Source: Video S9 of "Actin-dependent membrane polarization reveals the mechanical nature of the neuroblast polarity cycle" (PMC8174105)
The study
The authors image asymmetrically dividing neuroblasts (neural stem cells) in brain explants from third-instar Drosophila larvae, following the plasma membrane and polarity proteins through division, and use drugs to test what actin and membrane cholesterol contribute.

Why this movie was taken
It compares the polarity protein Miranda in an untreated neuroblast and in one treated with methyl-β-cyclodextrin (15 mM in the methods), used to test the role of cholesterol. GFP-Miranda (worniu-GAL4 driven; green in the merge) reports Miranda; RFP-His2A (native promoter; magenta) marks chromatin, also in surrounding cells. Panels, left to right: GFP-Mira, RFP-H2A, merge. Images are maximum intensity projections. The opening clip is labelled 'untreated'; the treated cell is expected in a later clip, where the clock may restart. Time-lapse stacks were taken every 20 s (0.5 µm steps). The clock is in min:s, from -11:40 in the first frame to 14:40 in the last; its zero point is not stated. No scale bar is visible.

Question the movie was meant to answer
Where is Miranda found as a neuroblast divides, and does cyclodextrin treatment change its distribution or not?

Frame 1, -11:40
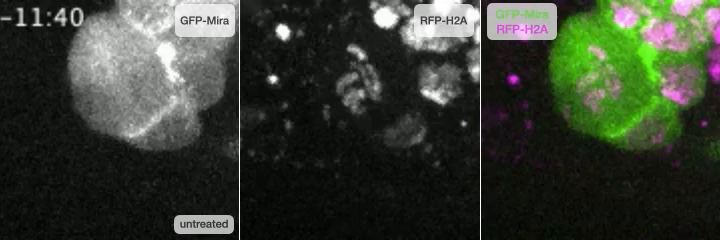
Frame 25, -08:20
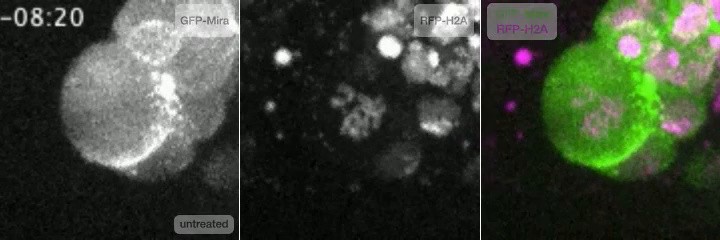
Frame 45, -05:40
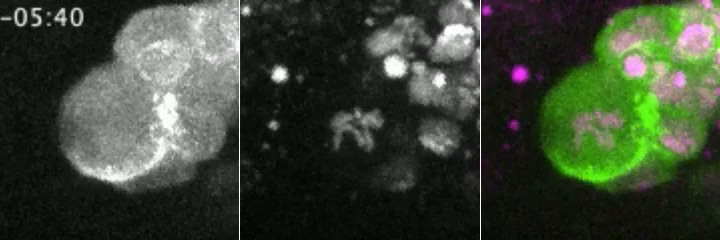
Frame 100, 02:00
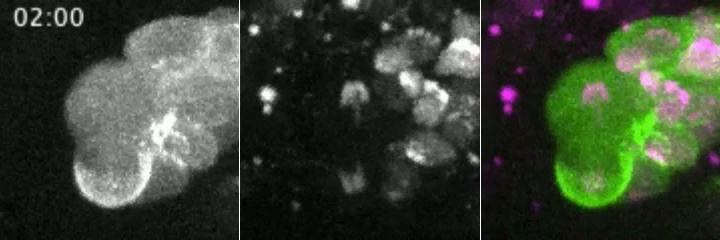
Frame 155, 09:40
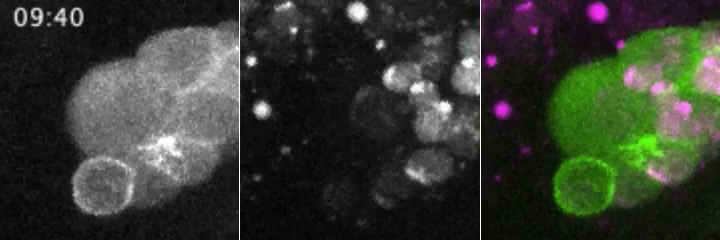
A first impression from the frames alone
A long-lived Miranda patch changes from clumps to branched strands, then a loop, then a knot. In the frames the patch begins as a clumpy band, looks branched or filamentous from about 01:40 to 10:20, becomes an open loop near 17:20 and a compact knot by 19:00 to 21:20. It outlasts the ring on the new GMC although both are Miranda in the same lineage. Inference: it could be a folded membrane reservoir, protrusions between cells, an old abscission or ring-canal-like remnant, or endocytosed membrane that escapes the clearance acting on the GMC cortex. It is near the top of the display range, so its true decay is unknown.

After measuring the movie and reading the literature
Old Miranda patch compacts and outlasts new ring
In the single untreated fly neural stem cell filmed, a bright tangle of the fate protein Miranda at the contact with older daughter cells stays visible for the whole 33 minutes and draws in from strands to a compact knot, while the Miranda ring on the newest daughter fades; what the tangle is made of was not tested.

What cannot be tested comes first. No movie opened pairs Miranda with a membrane, midbody or endosome marker, and there is one untreated Miranda cell, so the nature of this structure stays open.

In that cell the neuroblast divides and passes its basal Miranda to a new ganglion mother cell (GMC). A second Miranda-bright structure lies where the neuroblast meets older progeny. It is there at -11:40, before this division delivers Miranda, and still there at 21:20. Its fine pattern persists between 20-s images (correlation 0.75-0.79, against 0.33 in cytoplasm), so it is not noise.

After cytokinesis it tightens. With the new GMC ring masked, its radius of gyration falls from 16.8 to 10.3 pixels between about 4 and 20 minutes, and it falls at all five thresholds tried. Area is another matter: it shrinks at fixed cut-offs but rises or recovers when the cut-off follows neighbouring or neuroblast brightness. Tightening in extent is supported; loss of area is not. The separate loop stage near 17:20 is rejected, since loop-like views recur from 12 to 21 minutes.

The patch visibly outlasts the new ring. The ring goes from above to below neighbouring cytoplasm while the patch stays above both. But the patch is clipped, its unsaturated shoulder also dims, and the Methods report histogram-matching bleach correction, so no decay rate is claimed.

The likeliest account is folded or tubular membrane at an earlier daughter's contact, holding Miranda from a previous division. Membrane markers show such tangles in two of five movies and in Figure 1. The nearest paper, Loyer and Januschke, describes membrane tubules at the neuroblast/last-born GMC interface, which the GMC inherits. Three results count against a simple match: those tubules, and the mCherry-PH tangle here, go away by mitosis; the patch follows the older nucleus more than the new GMC but not rigidly; and the one cyclodextrin cell has no patch, which one cell cannot turn into a drug effect.

Whether Miranda is enriched, or membrane is merely dense, is untested. Projection does not add layers and Figure 4D shows the spot in a medial section, yet fine folds would look the same. Overexpression may prolong the signal. Figure 4D shows the patch without comment.

I rate it a single new example of known progeny-contact membrane and known uneven Miranda retention. Unsaturated sections with a membrane marker and endogenous Miranda would decide.

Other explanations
(1) More membrane per pixel with no Miranda-specific retention: as likely as retention, and compatible with the best reading. Needs a membrane channel; not run. Maximum projection does not sum layers, and Figure 4D shows a bright spot at the neuroblast border in a medial section, but folds below resolution would raise signal. 
(2) Reporter effect: 0.4 as a contributor. GFP-Miranda is driven by worniu-GAL4; C-terminally mCherry-tagged Miranda stays cortical in some daughters while untagged is diffuse. The tag differs, and it would not explain the shape. 
(3) Endocytosed or other internal GMC compartment: 0.2. Tightening to a knot fits; the early band along the cell border fits less well. 
(4) Midbody or ring-canal remnant as the whole structure: 0.1; the branched extent is tens of pixels, though a midbody could lie within. 
(5) Display, repeat or drift artefact: under 0.05 for existence; saturation does limit any statement on amount.

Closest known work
PMC6138640 (opened), nearest: tubular membrane extensions around the midbody at the neuroblast/last-born GMC interface; the interface is inherited by the GMC. Same: place, strand-like form. Differs: Miranda not shown in the passages read; its tubules vanish at mitotic entry, this patch does not. 
PMC5783611 (opened): Miranda binds plasma membrane; tagged Miranda can linger in daughter cortex. Differs: no branched patch in the passages read. 
PMC8174105 (source, opened): progeny-contact membrane behaviour without Miranda. 
PMC10331462 (abstract only): apical protrusions, other location. 
Left as new: a Miranda-bright branched patch at an older contact that persists through one division and tightens while the new GMC ring fades, n = 1.

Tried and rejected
GMC ring circle fit hit its lower radius bound after about 13:40, and a fixed-centre ray profile was noisy; replaced by the free-edge measure. The first tracker took in the basal crescent before cytokinesis. The early hull in a check could include the new-GMC ring edge; a check masks it and gives a similar fall. Arm withdrawal of a check is dropped as evidence: its window could include crescent or GMC-ring pixels up to about 05:00. 'Moves down with the older nucleus' was narrowed: the vertical gap in a check varied from 6 to 30 px. Loop as a stage: rejected. Constant excess signal (46-48k after 11 min) is not claimed because of clipping.

